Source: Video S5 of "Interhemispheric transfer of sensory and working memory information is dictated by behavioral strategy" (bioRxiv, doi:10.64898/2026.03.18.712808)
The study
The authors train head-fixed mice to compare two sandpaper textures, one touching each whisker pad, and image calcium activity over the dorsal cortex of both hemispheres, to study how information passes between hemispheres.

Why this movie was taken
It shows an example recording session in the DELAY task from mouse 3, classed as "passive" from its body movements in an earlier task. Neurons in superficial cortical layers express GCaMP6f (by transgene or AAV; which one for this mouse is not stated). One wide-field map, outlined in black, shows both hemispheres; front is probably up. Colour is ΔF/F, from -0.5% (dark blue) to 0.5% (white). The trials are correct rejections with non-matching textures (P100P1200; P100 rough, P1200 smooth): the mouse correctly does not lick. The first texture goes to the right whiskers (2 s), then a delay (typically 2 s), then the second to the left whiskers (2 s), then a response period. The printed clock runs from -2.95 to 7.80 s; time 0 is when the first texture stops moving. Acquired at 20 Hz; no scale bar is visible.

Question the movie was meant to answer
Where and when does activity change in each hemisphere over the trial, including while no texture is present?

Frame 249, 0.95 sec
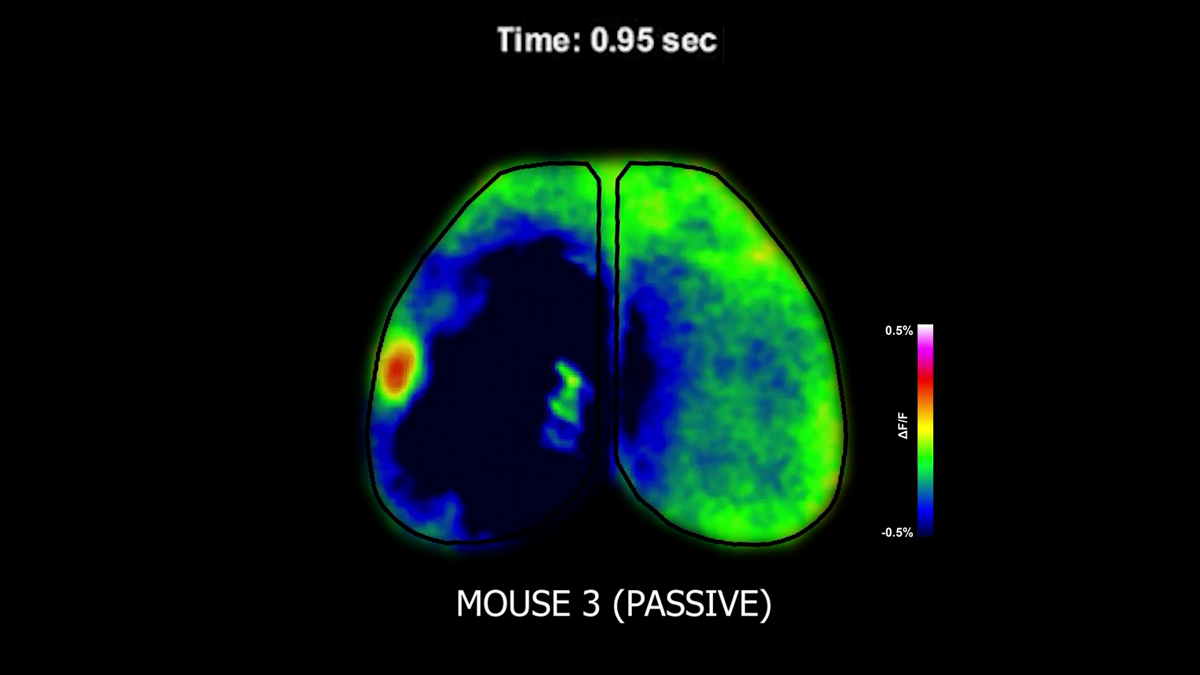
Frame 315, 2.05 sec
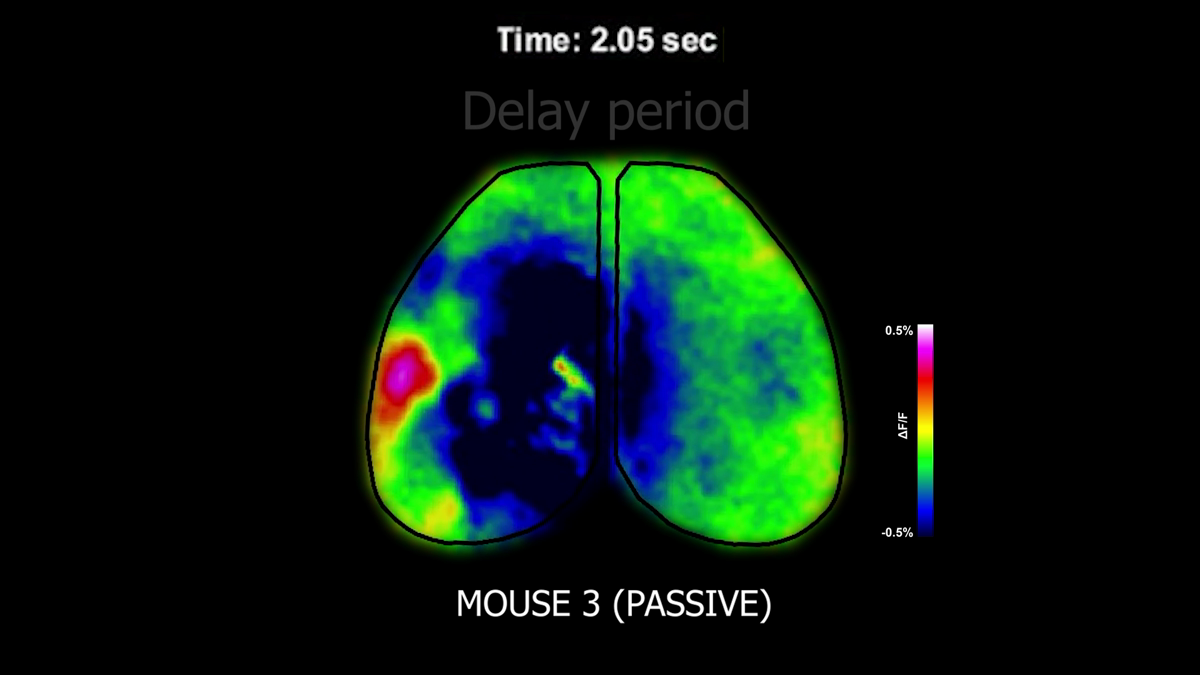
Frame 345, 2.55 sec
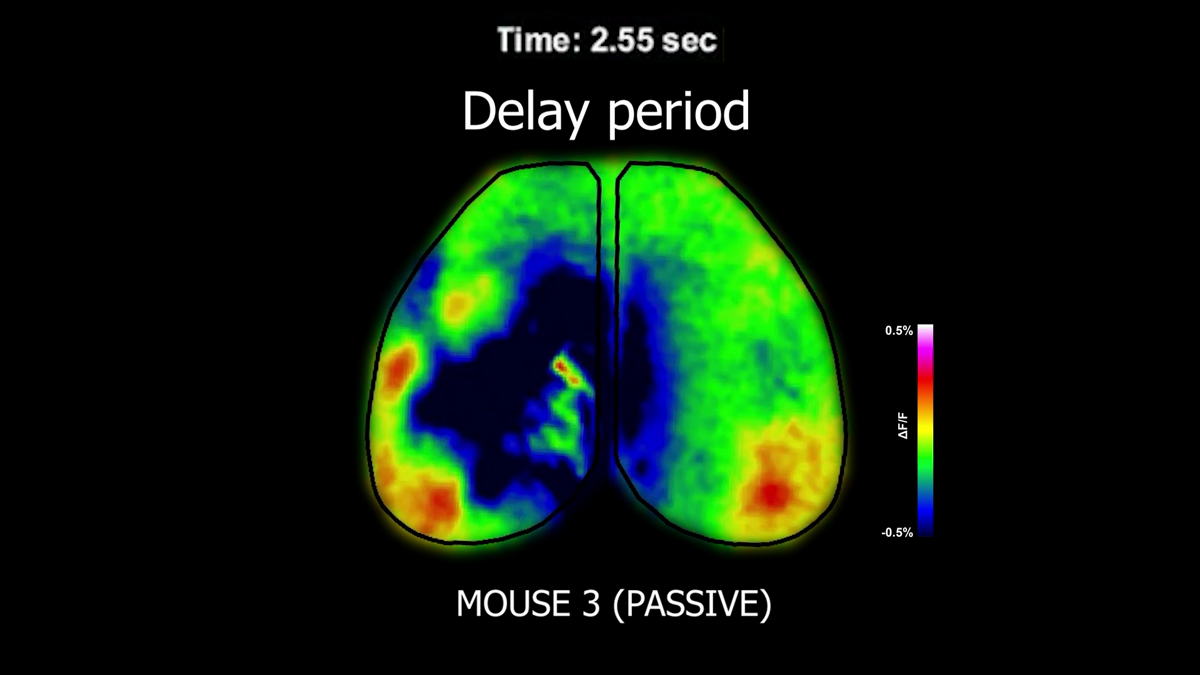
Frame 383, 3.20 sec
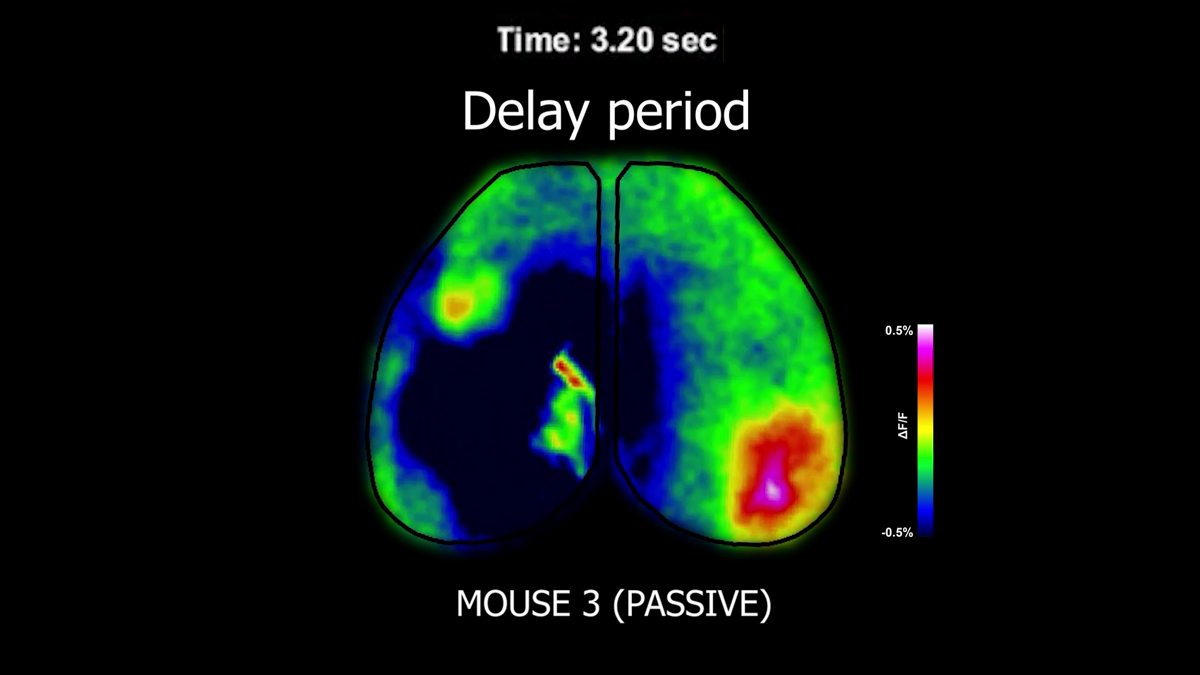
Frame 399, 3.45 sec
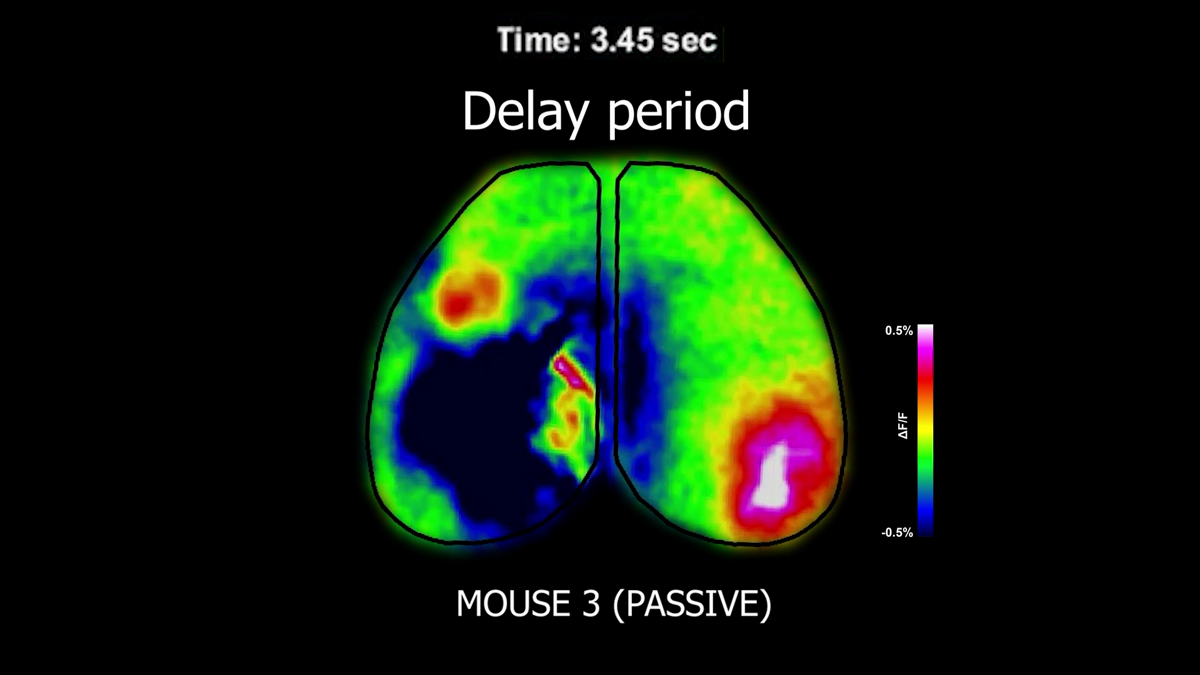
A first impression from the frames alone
Relay around the start of the delay: left touch focus, left posterior, then the mirror-matched right posterior site. Frames: the left lateral focus peaks near 2.05-2.10 s. The left posterior pole rises by 2.40 s as the lateral focus falls. Right posterior cortex grows from 2.40 s and nears the ceiling by 3.05 s, while the left pole fades below baseline. The two posterior sites sit at nearly mirrored positions across the midline, as expected for homologous areas. Established: callosal axons link homologous association areas. Inference: this is the clearest candidate in the movie for a handover of first-texture information to the hemisphere that will receive the second. However, the left lateral rise already begins by about 1.50-1.80 s, before the nominal withdrawal. Texture motion, sound, sight or expectation could give the same order.

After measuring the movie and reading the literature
Delay-time activity passes from left to right brain
After the first texture leaves the right whiskers, activity peaks at the left side of the mouse cortex, then the left back corner, then the mirror-image right back corner; the authors already report this sequence as a memory handover, but one movie cannot tell a handover from separate responses to each texture moving.

The first reader's description is accurate for this movie, the only passive imaging movie available. When the colours are turned back into dF/F, the left lateral focus peaks at 2.05-2.10 s (0.32%), the left posterior pole at 2.55-2.60 s (0.18%), and right posterior cortex overtakes the left pole at 2.55 s, reaches 0.43% at 3.05 s and hits the display ceiling from 3.45 s, while the left pole falls below zero. The two posterior foci are mirror images to within about 10 pixels. The right rise is far above residual noise.

One detail changes. The field brightens and dims as a whole, and part of the early left lateral rise is this shared signal. With it removed, the left pole starts no later than the lateral focus (1.80 against 1.95 s), so the first step is an order of peaks only. Fig. 7c also shows left barrel cortex and left P rising together.

The finding is not new. The Video S5 caption points out the flow from left P to right P, and from barrel cortex to P. Fig. 7 maps, plots and times it, and Fig. 8 decodes texture type. In the active mouse of Video S6 there is no such shift, as the paper says.

Whether information is handed over is untested here. The delay is not free of stimuli: in passive Video S3 the first texture is withdrawing or the second approaching throughout it in 6 of 6 trials. In the calcium movie left P also rises before texture 1, and right P rises again at 6.1 s without left P leading. Each P area may therefore respond to, or expect, motion of the opposite texture. Several results go against a strict version: right P starts before texture 2 would be in view on the Video S3 timing; the time-shift match was not specific; and in Fig. S4 the P patch is on the unexpected side in 1 of 3 passive mice and one-sided when both textures approach. The decoder, for its part, compares Hit types in which both textures are the same, so it does not isolate the first texture. The 405 nm control argues against blood flow.

A side finding: the movie is labelled Mouse 3 but looks like the session shown as Mouse 1 in Fig. 7b, and Fig. 7c 'Mouse 1' carries mouse 3's session count. This is probably a labelling swap.

Fig. S9, with decoding for each mouse, was not opened because calls ran out.

Verdict: real, already reported by the authors, cause undecided.

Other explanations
1. Handover of first-texture memory from left P to right P, the authors' reading (about 38%). For: the sequence in three passive example sessions; decoder weights move from left P to right P in mouse 2 (Fig. 8c); bilateral P weights differ from shuffle. Against: no causal test found in the parts read; left and right P weights have opposite signs in 1 of 3 passive mice (mouse 1, Fig. 8d); the decoder compares Hit P100P100 with Hit P1200P1200, so first- and second-texture identity are the same variable; Fig. 7g puts the switch at about 1.05 s, inside the first texture, in 1 of 3 passive mice.
2. Expectation or attention moving to the other side, without texture content or a motion drive (about 12%). For: right P climbs until about 4 s and drops by 4.3 s; P is active before the stimulus in passive mice. Against: it does not predict the second rise at 6.1 s.
3. Blood-flow or other non-calcium signal (about 4%). For: single 473 nm excitation, large negative areas, vessel-like streaks near the midline. Against: the 405 nm DELAY control is nearly flat (Fig. S5c,d).
4. Display artefact (about 1%). Clipping hides amplitudes but cannot create separate, mirrored, differently timed peaks.

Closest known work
Nearest, opened: the source preprint 10.64898/2026.03.18.712808, with the same movie, sequence and interpretation; nothing in the sequence is left as new.
PMC12572922 (opened at passages): monkey prefrontal 'active handoff' as a tracked target crosses hemifields; same idea of a receiving hemisphere that anticipates; differs in species, area, modality and electrical recording.
PMC13500473 (search opening only): prefrontal hemispheres in monkey working memory; no whisker task.
PMC10624423 (search opening only): cortex-wide calcium imaging in a whisker texture task, about trial history.
PMC8253780 (search opening only): interhemispheric barrel-cortex coupling falls during whisking; bears on passive versus active mice, not on area P.
The group's earlier work on P in passive mice is cited in the preprint (refs 32, 33) and was not found in the searches.

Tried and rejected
Relay as display or noise artefact: rejected. Onset order as support for a lateral-to-pole relay: not supported once the common signal is removed. Time-shift matching of left and right P as proof of a repeated approach response: rejected, because a control disc reached r=0.94 at another lag and 4.45 s fits no known texture interval. Locking of right P to visible texture-2 approach: not supported on Video S3 timing, where the texture appears later than right P onset; playback speed there is assumed and the mouse may differ. Floor fractions in a check included background and were replaced in a check. Video S6 disc values in a check used the S5 scale and are used only for order, which a linear scale change does not alter.

